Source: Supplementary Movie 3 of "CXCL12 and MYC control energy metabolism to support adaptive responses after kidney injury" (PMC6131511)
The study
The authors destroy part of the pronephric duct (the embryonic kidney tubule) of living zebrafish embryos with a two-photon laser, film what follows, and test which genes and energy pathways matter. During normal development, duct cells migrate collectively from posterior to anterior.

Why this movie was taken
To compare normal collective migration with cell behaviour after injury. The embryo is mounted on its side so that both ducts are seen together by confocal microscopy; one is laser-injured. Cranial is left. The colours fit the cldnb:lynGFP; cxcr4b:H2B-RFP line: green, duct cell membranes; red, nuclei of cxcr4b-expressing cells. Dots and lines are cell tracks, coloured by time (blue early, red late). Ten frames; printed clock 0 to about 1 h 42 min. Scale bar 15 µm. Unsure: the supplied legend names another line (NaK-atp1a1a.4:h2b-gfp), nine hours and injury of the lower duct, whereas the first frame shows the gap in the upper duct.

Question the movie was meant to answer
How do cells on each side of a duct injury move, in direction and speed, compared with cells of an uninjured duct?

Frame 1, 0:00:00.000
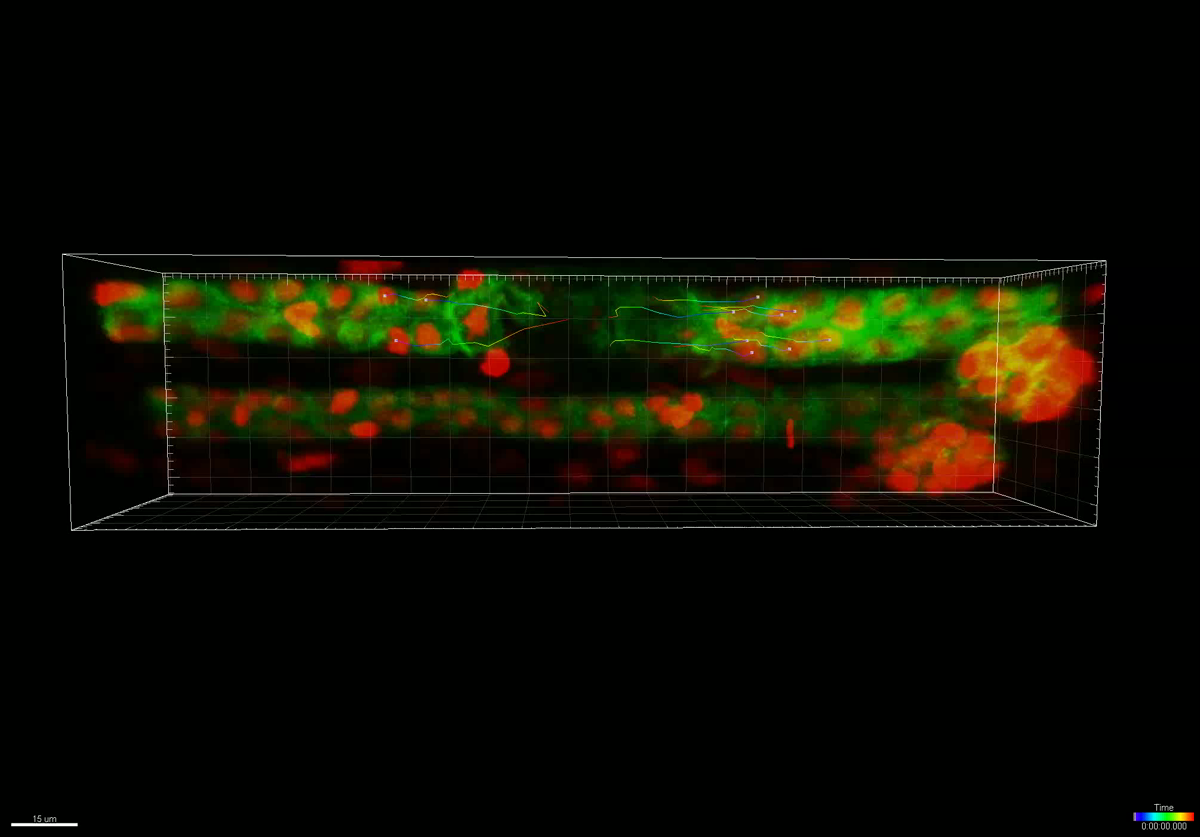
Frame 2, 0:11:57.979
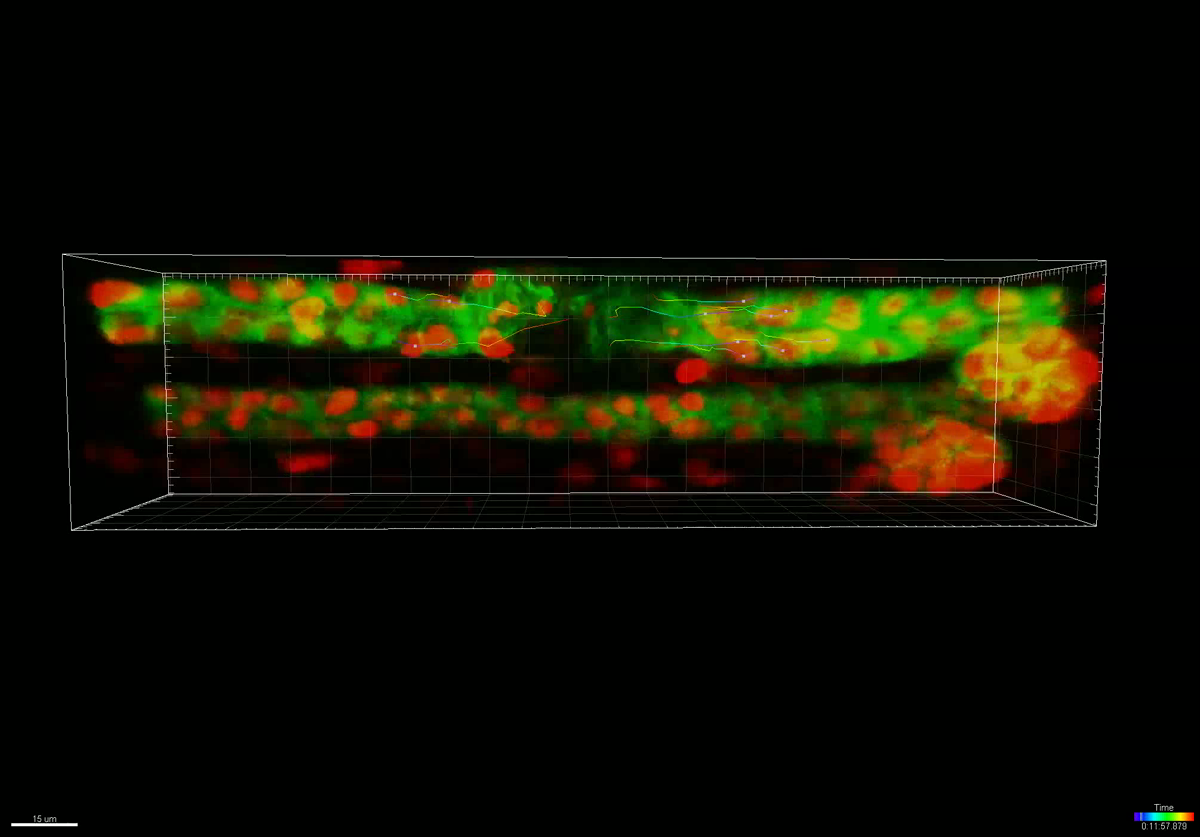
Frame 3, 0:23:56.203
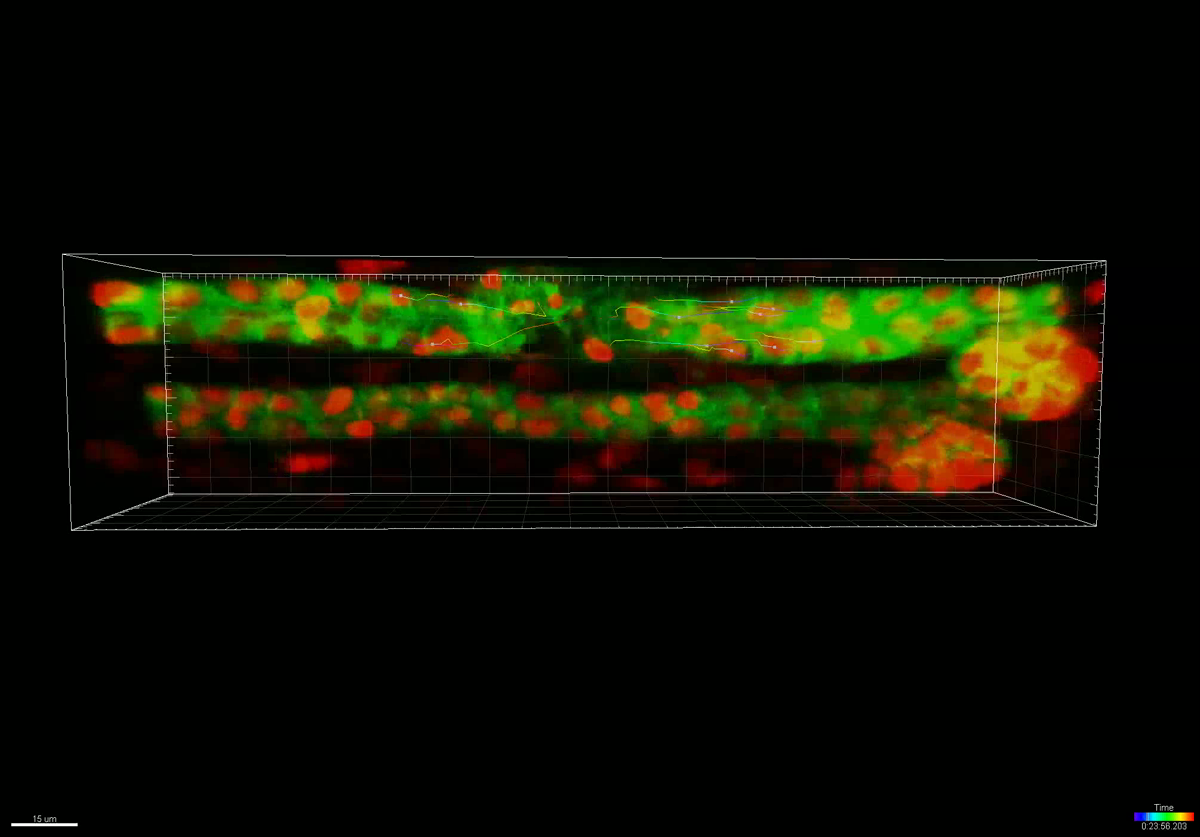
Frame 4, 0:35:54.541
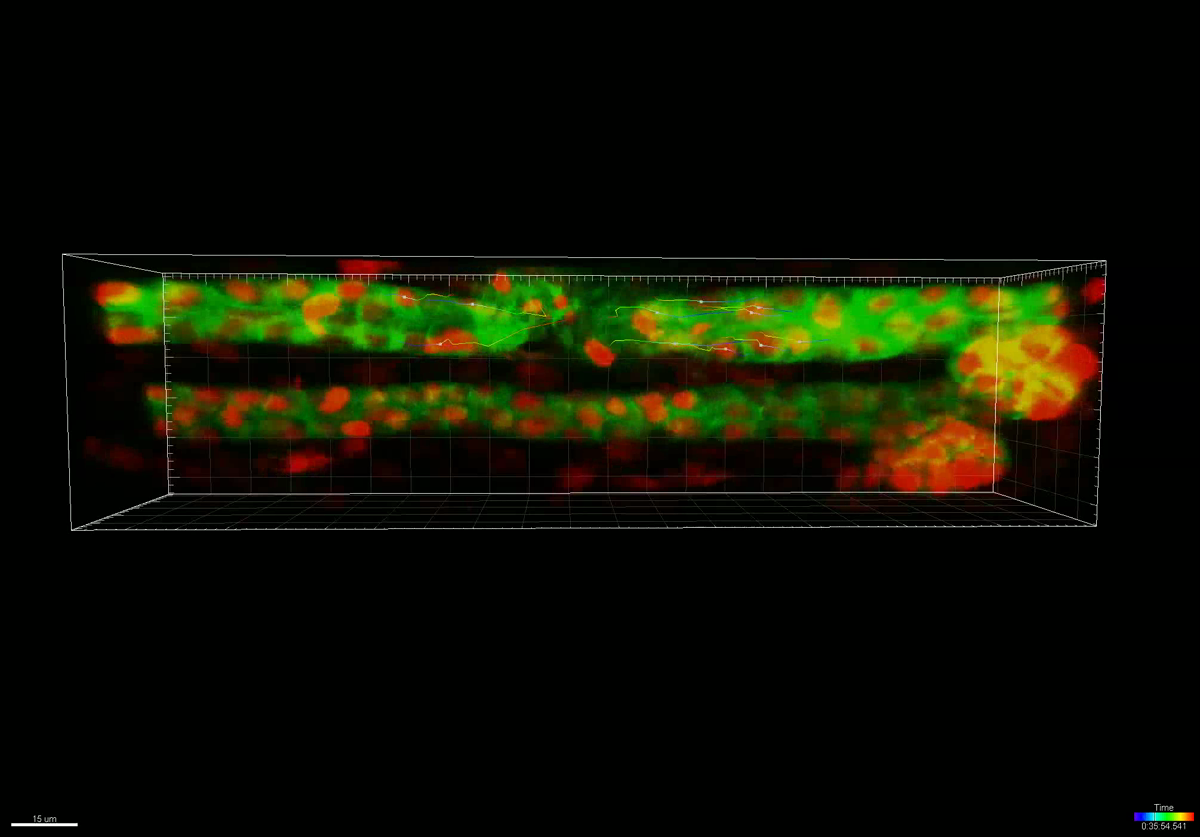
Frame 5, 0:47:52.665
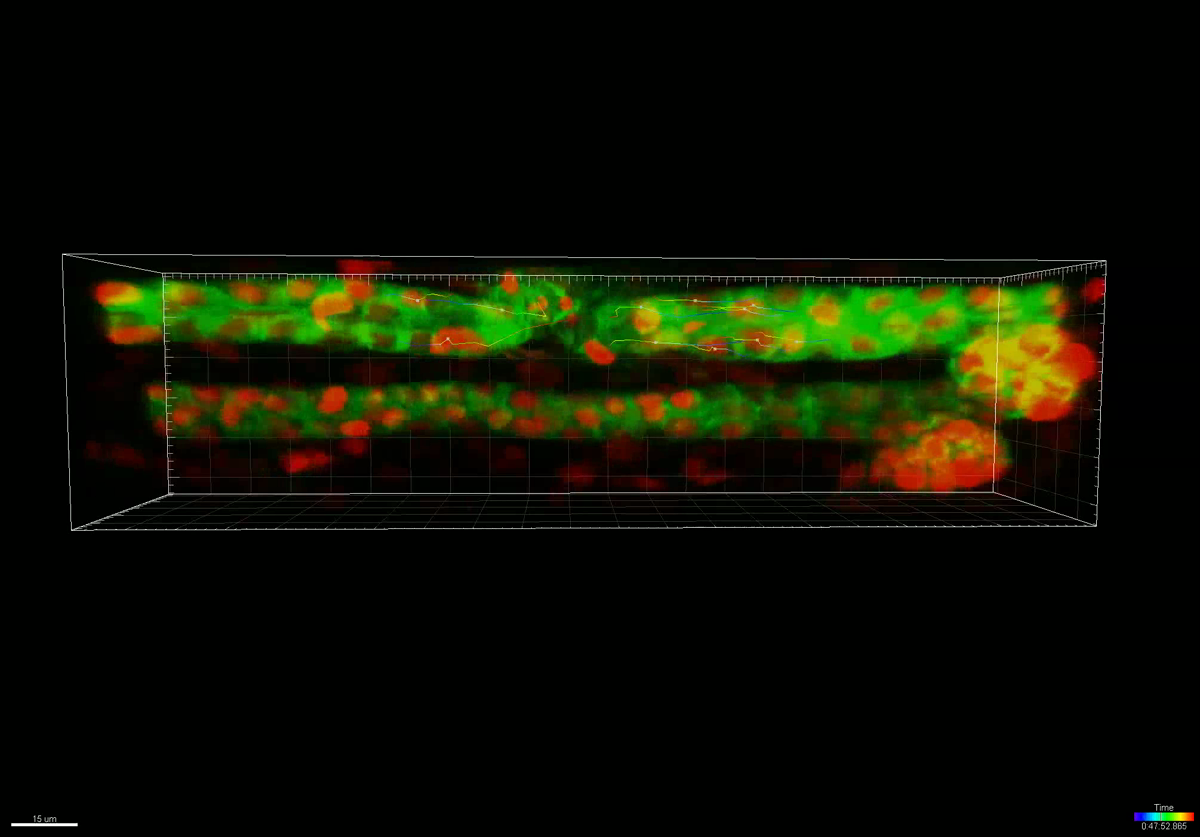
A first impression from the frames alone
Anterior duct cells reverse within 12 minutes, and the reversal fades with distance, so the duct must stretch or rearrange between wound and cranial end. Frames: tracked anterior nuclei already move tailward by frame 2. Nuclei well behind the edge also shift tailward, while those at the cranial end hardly move, and the intact duct keeps its slow headward drift. Knowledge: duct cells normally migrate headward as a connected collective. Inference: a reversal this early is more likely mechanical or signalling-driven than dependent on new transcription. The graded displacement implies a zone of strain or cell rearrangement behind the front, which could set how much tissue is available for repair. Early recoil could contribute to the first step but does not readily explain continued motion over more than 100 minutes.

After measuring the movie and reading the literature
Cut kidney duct stretches towards its wound
After a zebrafish kidney duct is cut, cells on the head side move towards the wound within minutes and move less the farther away they are, so spacing between them grows; both facts were already published.

The kidney duct of a zebrafish embryo normally creeps headward as one connected sheet. After a laser cut, the reader saw the head-side stump move back towards the wound within 12 minutes, less so with distance, and inferred a zone of stretch or rearrangement.

First, what could not be tested: there is no frame from before the cut, so the reversal itself is inferred; nothing here separates pulling from signalling, stretch from rearrangement, or old from new gene products.

What is seen holds up. In the first 12 minutes, 6 of 6 nuclei within 50 um of the stump end moved more than 1 um tailward, and 0 of 5 farther away did. By 108 minutes displacement was 25 um nearest the wound, 9-11 um at 41-52 um, 4-5 um at 62-88 um, and -0.9 um at the cranial end. The decline is not smooth: two crowded lower nuclei near the edge moved only 10-11 um, but leaving them out strengthens the trend. Spacing between a far and a near nucleus rose from 55 to 77 um while a pair in the intact duct kept its distance. The intact duct drifted headward. All six near nuclei kept moving after 48 minutes, which a brief recoil would not do.

The gradient repeats in Movie 1 (19 patches) and Movie 6 (five patches). Movie 2 shows moving ends and a still middle, but no grading between its two tailward cells. In the myca-depleted Movie 8 the proximal stump, as labelled in Supplementary Fig 9, stays put.

Best explanation: edge cells advance at once in a tube that stays connected, and those behind follow less. Trapped fluid may help. In Movie 6 the stump hollows from the first step while its edge advances, so fluid cannot be dismissed on timing. But unrepaired mutants have a swollen anterior duct and an open gap, and repair occurs without upstream flow.

None of this is new. The source draws a far anterior cell barely moving beside a near one that moves far (Fig 2a). PMC4092191 states that migration starts without delay, that its extent drops away from the edge, and that the epithelium stretches.

One residue remains: three features at 62-88 um waited about 48 minutes before moving 3-4 um. It is one embryo, small, and mixed with stump widening and a 2 um shift of an object outside the duct. It deserves denser tracking, not a claim.

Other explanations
(a) Passive recoil: <5% as main cause. It should open the gap; motion closes it and lasts >100 min in 6 of 6 near nuclei. Recoil before frame 1 cannot be tested.
(b) Fluid trapped upstream inflating the stump: about 20% as a contributor, <5% as sole cause. For: in Movie 6 the stump centre darkens from the first step (centre/wall 0.86, 0.65, 0.62, 0.38, 0.27 at 0-32 min) while the edge advances, so I cannot say that motion comes first there; Movie 1 balloons; Movie 3 widens late. Against: in Movie 6 the outer width is unchanged at 8-16 min (62, 60, 60 px) and the edge still advances at 40-48 min as the darkening recedes; unrepaired cxcl12a mutants have a dilated anterior duct yet an open gap (Fig 4e legend); repair occurs without upstream flow and in ift88 mutants.
(c) Drift or rotation: about 3% for near cells; about 30% as contributor to the late shift of far cells.
(d) Delayed front-to-rear recruitment: about 30%, compatible with the main explanation; also limited by detection, since slow small shifts appear late.

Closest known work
PMC4092191 (opened) is nearest: bidirectional migration starts 'without delay immediately after the death of the injured epithelial segment', is fastest in the first hours, and its extent depends on position: about 50 um next to the injury moves similarly, then drops, with most stretch about 100 um away (Fig S3, read as legend). Obstructive dilatation is also reported. Differs: pairs across the wound measured at closure, other lines and ages, plateau within 50 um; here displacement already falls within 50 um in one stump. What is left as new: only a possible delay in far cells.
PMC6131511 (source, opened): gradient drawn in Fig 2a, stretch in Fig 2b.
PMC9455417 (opened by passages): response 'within minutes after injury'; proximal reversal.
PMC9322613 (opened by passages): anterior reversal, nucleotide signals.
PMC3399848 (abstract only): migration-induced stretch in normal development.
PMC4109844 (abstract only): propagating waves of directionality in monolayers.

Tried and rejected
First crop was black and redone. Reading the Imaris dots automatically found none, so nuclei were tracked directly. Posterior track P2 stuck to a static line. Movie 6 nearest patch lost its target; Movie 6 edge readings after 48 min include embryo drift and were not used. Movie 1 changes field between frames 2 and 3, so recoil there cannot be measured. Stump height at x 420-480 was contaminated by nearby objects. Movie 2's clock looked unreliable, so no rates are given. My first idea that motion precedes lumen swelling was dropped as a general claim: in Movie 6 both begin in the first step. Searches for delayed recruitment or dilation-driven movement found no pronephros report beyond those cited.

